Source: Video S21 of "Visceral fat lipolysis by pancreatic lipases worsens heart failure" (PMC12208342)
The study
The authors examine what happens when pancreatic enzymes come into contact with fat tissue, in patient samples, in mice and in cultured cells. In culture they add purified enzymes to 3T3-L1 cells, a mouse line differentiated into adipocytes that store triglyceride in lipid droplets, and film them live by confocal microscopy.

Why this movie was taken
It is one channel of a recording of 3T3-L1 adipocytes exposed to honeybee venom phospholipase A2 (HbPLA2), which acts on phospholipids, together with "lipase": human pancreatic triglyceride lipase fused to mCherry (PNLIPmCherry) plus its cofactor colipase. Only the mCherry channel is shown (red), reporting where the added lipase is. The cells themselves are not labelled in red. Lipid droplet stain, TO-PRO-3 and bright field are in companion movies. Single panel, 20x objective, one image every 3 min; the printed clock, read as h:min, runs to 06:00. No scale bar is visible.

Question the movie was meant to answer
Where is the added lipase relative to the adipocytes, and does its distribution change over time?

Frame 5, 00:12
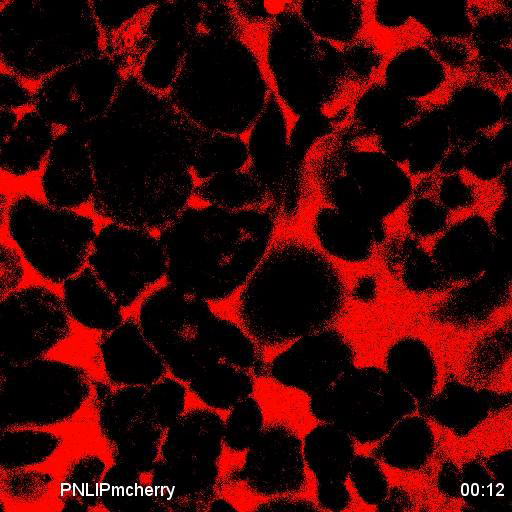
These 3T3-L1 adipocytes store triglyceride in cytoplasmic droplets, each coated by a phospholipid monolayer and proteins. They normally mobilise it from inside with their own lipases, on hormonal demand. Pancreatic lipase works elsewhere: in the gut it sits on fat-water interfaces, anchored by colipase, and cuts triglyceride into fatty acids and monoglyceride. Added to the medium, it is separated from its substrate by the plasma membrane, which a folded protein of this size should not cross unaided. HbPLA2 cleaves phospholipids into lysophospholipid and fatty acid, so it could breach that membrane, and perhaps disturb the droplet coat too. The experiment asks whether the lipase then gets in and where it settles.

No lipase signal is present from 00:00 to 00:09; by 00:12 PNLIPmCherry fills the medium and the narrow clefts between cells, so it was probably added in that interval. Most adipocytes exclude it and stand as dark profiles, with no clear rim of enzyme at their surfaces, so most membranes still appear to be a barrier to protein, whatever HbPLA2 has done to their lipids. A few cells contain faint patches of signal, and one near the upper left has a mesh-like texture. The companion TO-PRO-3 recording marks that cell as permeable at 00:00, so the mesh is probably leakage into a cell damaged before lipase arrived. mCherry reports where the lipase is, not whether it is cutting fat.

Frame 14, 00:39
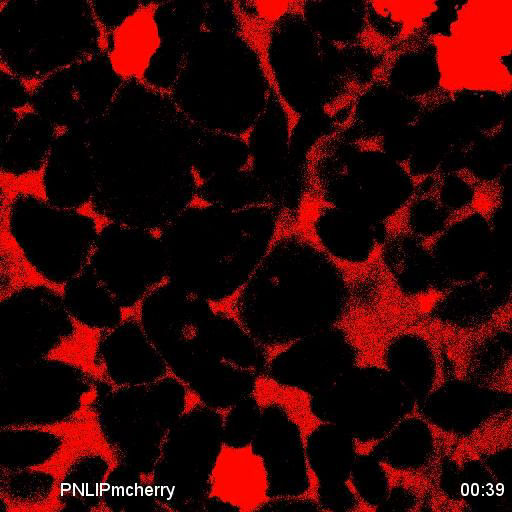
A minority of adipocytes have probably lost their barrier, and the lipase is piling up at those sites far above its level in the medium. The meshwork seen at 00:12 became a solid, cell-sized mass by 00:18. Others followed near the bottom by 00:21 and at the top right, where a small focus enlarged until about 00:36 to cover an area larger than one cell.

Leakage alone would only equalise PNLIPmCherry with the medium, so something must hold it there, most likely exposed fat, where colipase can anchor it. In the companion recording the droplet stain fades at the upper-left site over the same minutes, so the lipase is probably held on partly digested fat and its products rather than on intact droplets. Binding to debris or protein aggregation could look similar. The earlier mesh now looks more like lipase threading between droplets than endocytosis or surface folds.

Meanwhile the medium dims gradually, as expected if these sinks deplete free lipase, though bleaching or continued mixing would also do this. Most other adipocytes remain dark, many directly beside a mass, so failure is patchy: HbPLA2 exposure is shared, but membranes give way cell by cell.

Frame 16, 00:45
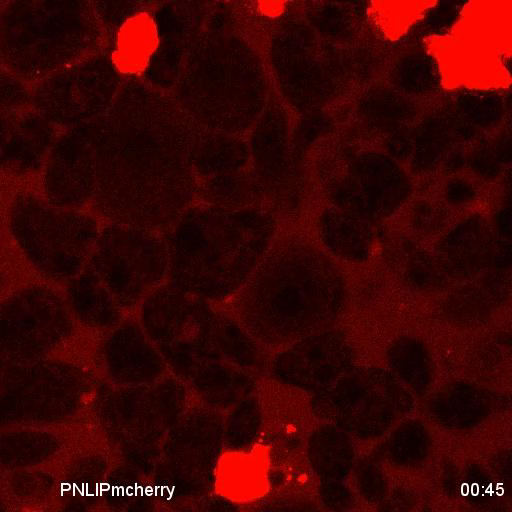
Another adipocyte has failed, and it shows the steps of entry. The cell beside the bottom mass still excluded PNLIPmCherry at 00:42; by 00:45 most of its dark profile is gone, the space holds lipase at the level of the medium, and several bright spots stand within it. Filling within one 3-min interval fits abrupt membrane rupture better than slow uptake. The places that stay dark coincide with large droplets in the companion stain, and the bright spots lie beside these droplets rather than inside them, so lipase is probably catching on fat at or near their surfaces while the triglyceride cores exclude it. That cell's many small droplets had already merged into a few large ones by 00:39 in the companion recording, while it still kept lipase out, so its interior was changing before the barrier to protein failed. HbPLA2 stripping phospholipid from droplet coats could cause this; phosphatidylcholine normally restrains droplet fusion (PMC10866454). The neighbouring mass extends a small lobe toward this site, and the patches at the top right become more solid or spread slightly.

Most other adipocytes remain darker than the medium. Their newly visible interior haze appears with steps in display contrast at 00:42 and 00:45, so it is not evidence of entry.

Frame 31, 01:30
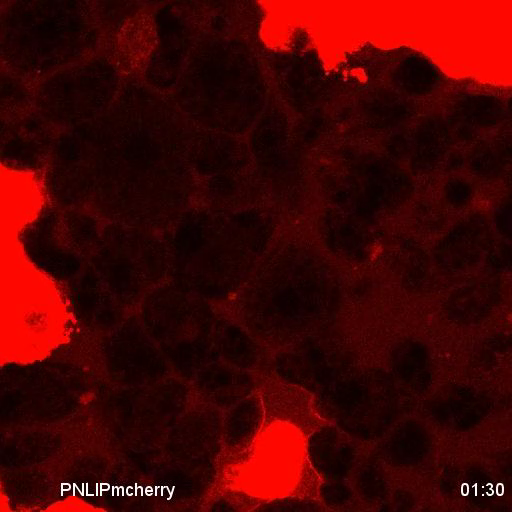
Lipase capture now spreads outward from existing sites, and it is reversible. The top-right patches fuse and advance along the upper edge. A mass entering at the left edge by 01:06 reaches the next adipocyte, which still excludes PNLIPmCherry at 01:15, is bordered by small spots and partly covered at 01:24, and is almost hidden by 01:30. The dim patch left inside it lies over the large fused droplet seen in the companion stain, as expected if triglyceride excludes the enzyme. Fatty acids made by trapped lipase could be damaging neighbouring membranes, but released fat flowing over cells would look similar. Adjacent dark profiles still exclude the enzyme, so contact alone does not open a cell.

The bottom mass absorbs the spotted site by 00:54, then rounds up and shrinks on one side, while thin lines of lipase appear along nearby cell borders, perhaps on spread lipid or damaged membrane. The upper-left mass turns granular from 00:54, fades steadily and is only slightly above the medium by 01:30. In the companion recording the droplet stain at both sites is lost before the lipase leaves, by about 00:24 at the upper left and 01:12 at the bottom. So lipase probably lets go once its fat has been consumed, which argues against irreversible aggregation and permanent sinks.

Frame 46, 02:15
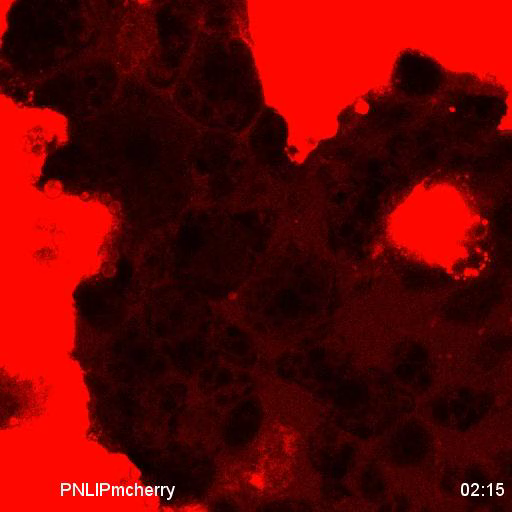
A fresh adipocyte failure shows lipase settling on round surfaces, the best evidence so far that exposed droplets hold it. On the right, away from any mass, PNLIPmCherry appears as a small focus at 01:54; by 02:00 it outlines a cell-sized cluster of rings with dimmer centres, as expected for an enzyme binding the oil-water interface but excluded from the triglyceride core. The rings coincide with individual droplets in the companion stain, so membrane blebs are an unlikely explanation. By 02:06 the cluster is nearly solid, then it enlarges, with small beads at its edge, probably shed fat. In the companion stain most of these droplets are gone by 02:15, which fits digestion once lipase has bound.

This isolated onset shows that failure does not require contact with an existing mass. Elsewhere the top mass wedges between adipocytes and the left masses join, while a top-right cell largely enclosed by lipase still excludes it. The bottom mass breaks up further from 01:45 and leaves faint granules by 02:15. Its droplet stain disappeared long before, reinforcing that capture lasts only while fat or its products remain; its neighbours still exclude lipase, and the thin border lines have faded.

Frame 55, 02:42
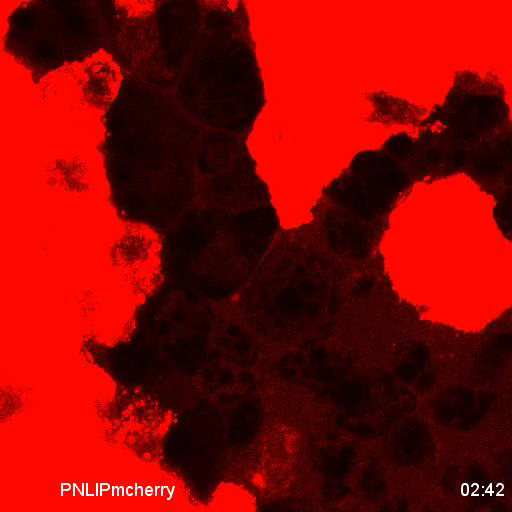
Adipocyte failure now runs mainly as an advancing front, and cells at its edge seem to pass through the same steps: enclosed, beaded or mottled, then filled with PNLIPmCherry. The enclosed top-right adipocyte that still excluded lipase at 02:15 shrinks as a dark profile by 02:18 and by 02:24 is filled except for a dim round core that soon fades. The companion stain shows one large droplet at that core, still intact at 02:24, so lipase first fills the cell around its fat and invades the droplet later. The right-hand mass grows in jumps: beads and rings fringe it, the fringe becomes solid by 02:24, another forms below by 02:30 and has merged by 02:33. The left front does likewise, with a fresh bubbly cluster at its lower edge by 02:42. The beads are probably droplets coated by lipase before they coalesce or the signal saturates.

This local order favours injury spreading between neighbours, probably by fatty acids, although released oil covering cells still fits. The right mass then grows less after 02:33, and adipocytes squeezed between it and the top mass still exclude lipase, so a neighbouring mass raises the risk of failure without making it immediate.

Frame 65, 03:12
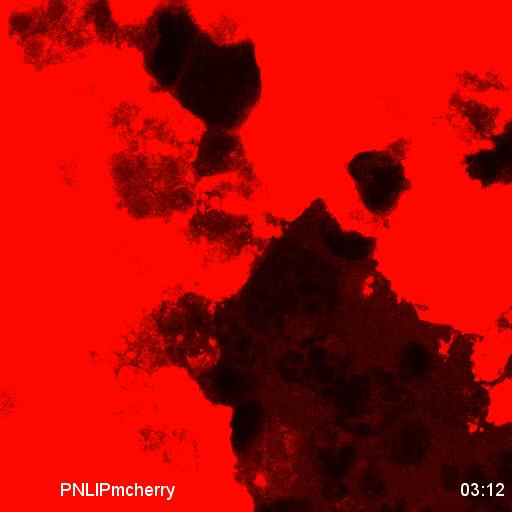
Adipocyte failure accelerates, and PNLIPmCherry now enters from several sides. Along the left front, a large adipocyte becomes ringed and beaded at its exposed edge at 02:51 and is mottled throughout by 03:03. Below the next small cell, an adipocyte fills by 03:03 within a sharp, cell-shaped outline while that cell still excludes lipase; it turns hazy by 03:12. Filling that respects cell borders supports loss of each cell's own barrier over oil flowing across the layer.

Between the right and top masses, bridging adipocytes give way through lipase-rimmed round profiles, probably droplets, at 02:48-02:51. The masses join by 03:03, stranding one dark profile that still excludes enzyme; the companion stain shows a very large fused droplet filling much of this cell. Fatty acids accumulating from several sides could explain the faster spread, alongside continuing HbPLA2 damage.

Failed cells leave dim remnants. The rounder ones coincide with large droplets in the companion stain and so are probably triglyceride that lipase has not yet entered; the mottled ones may be lipid-poor residue. No large mass clears, so the reversible capture I described earlier does not apply to all sites. Two top adipocytes and much of the lower layer still resist.

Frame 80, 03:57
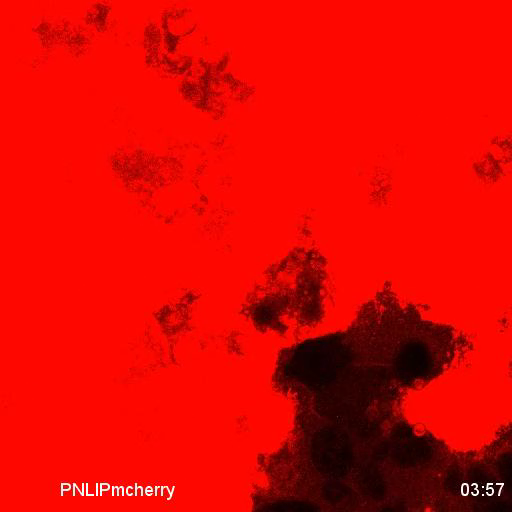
Almost all the upper adipocytes have now lost their barrier. The two holdouts at the top still exclude PNLIPmCherry at 03:18, but both are mottled within their own outlines by 03:27, and the stranded cell fills over the same period. The companion stain shows the holdouts occupied by a few large fused droplets, which are still round when the mottling begins, so lipase enters around the fat before it enters the fat. Their near-joint failure after long enclosure suggests a threshold, probably fatty acid and lysophospholipid damage outrunning membrane repair.

The front also erodes the lower layer from both sides. The large adipocyte at its tip first becomes a darker, rounder profile by 03:36-03:42, then beaded at 03:48, and by 03:57 is a cut-off remnant; the next cell behind it has just darkened too. In the companion recording both contain large droplets at this stage, and the cell behind holds one big sphere formed from smaller ones. So the darkening probably shows fat merging into large cores that exclude lipase, alongside any rounding of the injured cell.

Lipase-rimmed spheres on the right-hand edge at 03:57 fit coated droplets, or blebs. Older remnants shrink as signal invades them, though saturation hides any turnover inside the mass.

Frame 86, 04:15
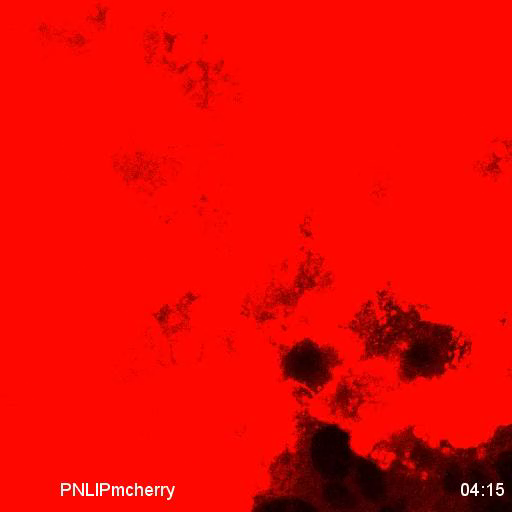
The front has cut through the lower layer by opening an adipocyte in its middle, and this one shows how lipase spreads inside a failing cell. PNLIPmCherry gathers as faint spots on the side facing the right-hand mass from 03:57 and is clear there at 04:00. It fills that half by 04:06 while the far side is still dark, traces a continuous rim around a mottled interior at 04:09, and has filled most of the cell by 04:15. This staged filling suggests a local breach, with lipase then binding fat across the cell. The rim could be peripheral droplets, the damaged membrane, or released lipid in the surrounding cleft.

Two dark, rounded profiles are stranded above. Each coincides with one large sphere in the companion droplet stain, so the darkness is mainly a triglyceride core that excludes lipase, and it does not by itself show that the cell around it is intact. The left profile shrinks until little more than its sphere stays dark. Beads of lipase also appear above the right one, where bright field shows mostly open medium rather than cell.

By 04:15 another adipocyte at the lower edge has bright patches and rings, probably coated droplets, while an oval neighbour has darkened without filling. Older remnants keep fading, as far as saturation lets us see.

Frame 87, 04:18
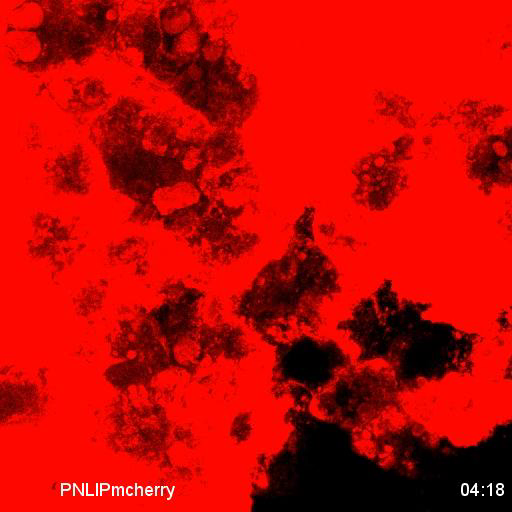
The only clear biological advance is at the lower edge, where the patchy adipocyte gains lipase-coated beads and rings even as everything else darkens. Its barrier is probably giving way, with enzyme collecting on droplets before it fills.

The dark patches that reappear across the failed area are not adipocytes expelling PNLIPmCherry: resistant cells and the remaining medium drop to black in the same interval, while the companion droplet and TO-PRO-3 signals do not jump, so this is almost certainly a display-contrast step. It does show that failed cells are unevenly loaded. Many keep lipase-poor, grainy interiors dotted with small bright spheres. Larger smooth bodies, some slightly dimmer inside, coincide with bodies that carry both the droplet stain and TO-PRO-3 in the companion recordings. They are therefore probably fused fat that has been altered, perhaps by partial digestion, since the two stranded spheres carry droplet stain without TO-PRO-3 and still exclude lipase.

Much of the fading of older remnants seen before was therefore probably saturation hiding them. The stranded profiles keep their dark cores, but with the background clipped, low-level leakage into the cells around them cannot be judged.

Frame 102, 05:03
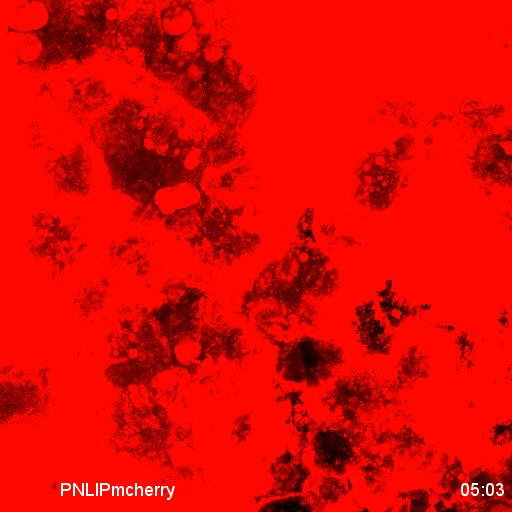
Lipase now reaches the last large fat stores. In the right-hand stranded profile, PNLIPmCherry enters as haze at 04:24, forms a bright rim around a dimmer centre by 04:33 and fills most of it by 04:42. This profile is one large droplet in the companion stain, and over the same minutes the sphere buckles, its stain weakens and TO-PRO-3 appears in it. That is the order expected if lipase coats a triglyceride surface and digests inward, turning a core that excluded it into a phase that holds it. The left stranded sphere yields slowly: still dark at 04:33, the profile is grainy by 05:03, with a paler lobe over the stained body and a small dark core beside it.

Lipase overruns most of the lower edge between 04:24 and 04:42, then slows, probably as intact cells run out. Former medium and cells both looked black there, so released lipid spreading outside cells probably contributes.

In older failed cells, smooth bodies brighten throughout while grainy residue barely changes, arguing against a display step alone. These bodies carry droplet stain and TO-PRO-3, so they are probably hydrated fatty acid and monoglyceride phases rather than blebs. The grainy residue has little of either stain, which argues against exposed nuclei and for stable lipid-poor remnants.

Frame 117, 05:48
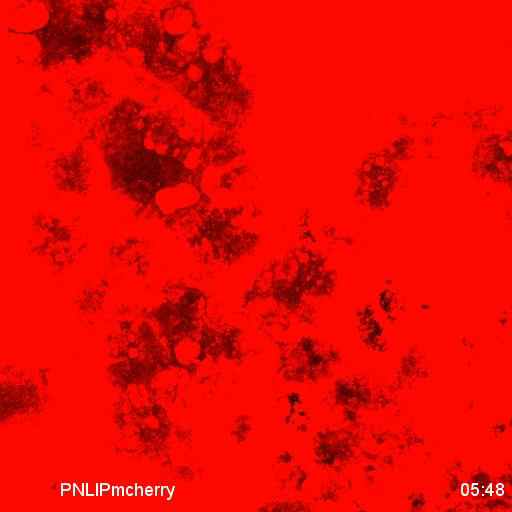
The last fat-rich sites are still loading with PNLIPmCherry, while most of the upper layer holds steady as lipase-rich material around grainy, lipase-poor residue. The rounded profile near the lower edge loses most of its dark interior by about 05:12, then changes more slowly. The companion stain shows it was a large droplet whose stain had already collapsed by about 04:54-05:06, so lipase fills it after its fat has changed. The left stranded profile keeps a dark core and a paler, smoother lobe until 05:24. The lobe overlies the stained body, which has by now taken up TO-PRO-3, so lipase is probably entering altered fat there. By 05:33 both profiles are breaking into speckle, probably small droplets or lipid products binding lipase once it reaches them.

These late sites come to resemble the older remnants, whose grain and smooth bodies hardly change over 45 min. Small overall brightness shifts occur at 05:12 and 05:42, but they cannot explain this contrast between sites, which supports lasting residue, perhaps protein-rich cytoplasm.

The blackest irregular gaps shrink gradually from their edges, some almost closing. Bright field shows open, cell-free areas there, so they are lipase-depleted medium being covered, probably by released lipid, rather than surviving cells. Spread is slowing, probably because little intact fat remains to expose, though saturation hides continuing hydrolysis.

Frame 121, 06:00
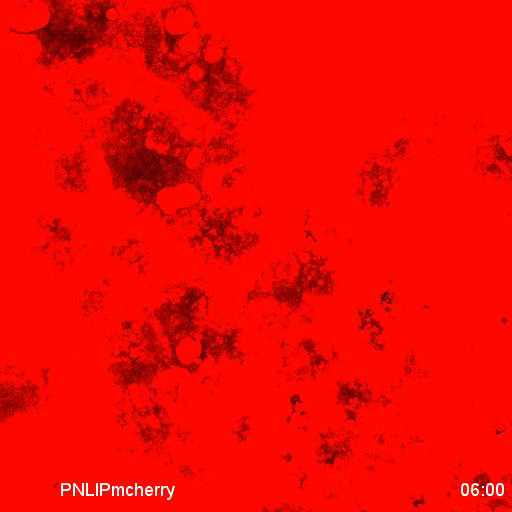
The adipocyte layer has no clear intact cell left, and PNLIPmCherry is still creeping into the lipase-poor residue, most visibly in the lower and right-hand remnants. One lower remnant loses much of its dark interior between 05:48 and 06:00, and those along the lower and right edges also shrink, whereas the large upper-left residues and their smooth bodies keep nearly the same outlines. Lipase is probably still binding newly exposed lipid, or released lipid is covering the residue. Many areas lighten together around 05:54, one black gap shrinks and then partly reopens, and the companion droplet stain brightens in the same minutes, so a small focus shift probably contributes.

Over six hours, lipase goes from surrounding mostly intact adipocytes to occupying nearly the whole layer, and it also covers areas that bright field shows as cell-free, so its final extent overstates entry into cells. The companion droplet stain covers about 28% of the field at 00:12 and about 9% at 06:00. This fits barrier loss, capture on cell lipid and loss of stored fat, but lipase position alone shows neither hydrolysis nor which enzyme caused the failure.

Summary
Each adipocyte keeps its triglyceride behind a plasma membrane that added lipase should not cross unaided. HbPLA2 attacks membrane phospholipids; once a cell opens, colipase can anchor PNLIPmCherry on exposed fat.

Lipase is absent until 00:09, then fills the medium at 00:12, and most adipocytes exclude it. From about 00:18 single cells hold lipase well above the level in the medium, which suggests binding rather than simple leakage. At 00:45 one cell fills within a single 3-min interval. At 02:00 lipase outlines ring clusters that coincide with droplets in the companion stain. Two early masses largely disperse after their droplet stain is lost, but from 01:06 others spread from neighbour to neighbour, merging by 03:03. Holdouts at the top fail by 03:27 and the lower layer is cut through by 04:15. The last dark round profiles, which are large fused droplets, load between 04:24 and about 05:33. By 06:00 lipase occupies nearly the whole layer, around grainy, lipase-poor residue. Fatty acids released by trapped lipase probably help injure neighbours, but this channel does not measure hydrolysis.

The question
The movie clearly answers whether the distribution changes. Lipase begins outside the adipocytes (00:12), concentrates at scattered failed cells (01:30), advances as merging fronts (03:12) and covers almost the whole layer (06:00), including some cell-free areas. Alone it answers only partly where lipase sits within cells. Read with the companion recordings, it first fills the cell around the droplets, then coats them (02:00), then enters them (04:24-04:42). At the advancing front, TO-PRO-3 stays near zero until roughly 10 min before lipase saturates, and droplet stain falls mainly afterwards, from about 25% of the area 6 min before to 8% an hour later. Saturation and display-contrast steps (00:42, 00:45, 04:18) prevent quantification of lipase itself. Without single-enzyme controls, this movie cannot assign the failure to HbPLA2, lipase or their combination.

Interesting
1. Failure spreads between neighbours, yet enclosed cells can resist for long periods: two at the top exclude lipase at 03:18, then fail nearly together by 03:27. Droplets in several such cells had already merged into large spheres, perhaps because HbPLA2 products weaken droplet coats. The local spread is fairly certain, its cause is not. Test with catalytically inactive PNLIP, orlistat or fatty-acid-binding albumin, timing TO-PRO-3 entry and droplet fusion in each cell.

2. Early captured lipase can disperse: the upper-left mass is little above the medium by 01:30 and the bottom mass is faint granules by 02:15. Droplet stain vanished first at both, so lipase probably leaves as its fat is consumed; fairly sure of the order, less of the reason. Test with z-stacks and inactive lipase.

3. Large fat bodies come in two states. At 04:15 three with droplet stain but no TO-PRO-3 exclude lipase, while all twelve that carry both are filled with it. The second state may be hydrated fatty acid and monoglyceride phases made by digestion. The difference is clear, its chemistry is a guess. Test with Raman imaging, inactive lipase and unsaturated exposures.

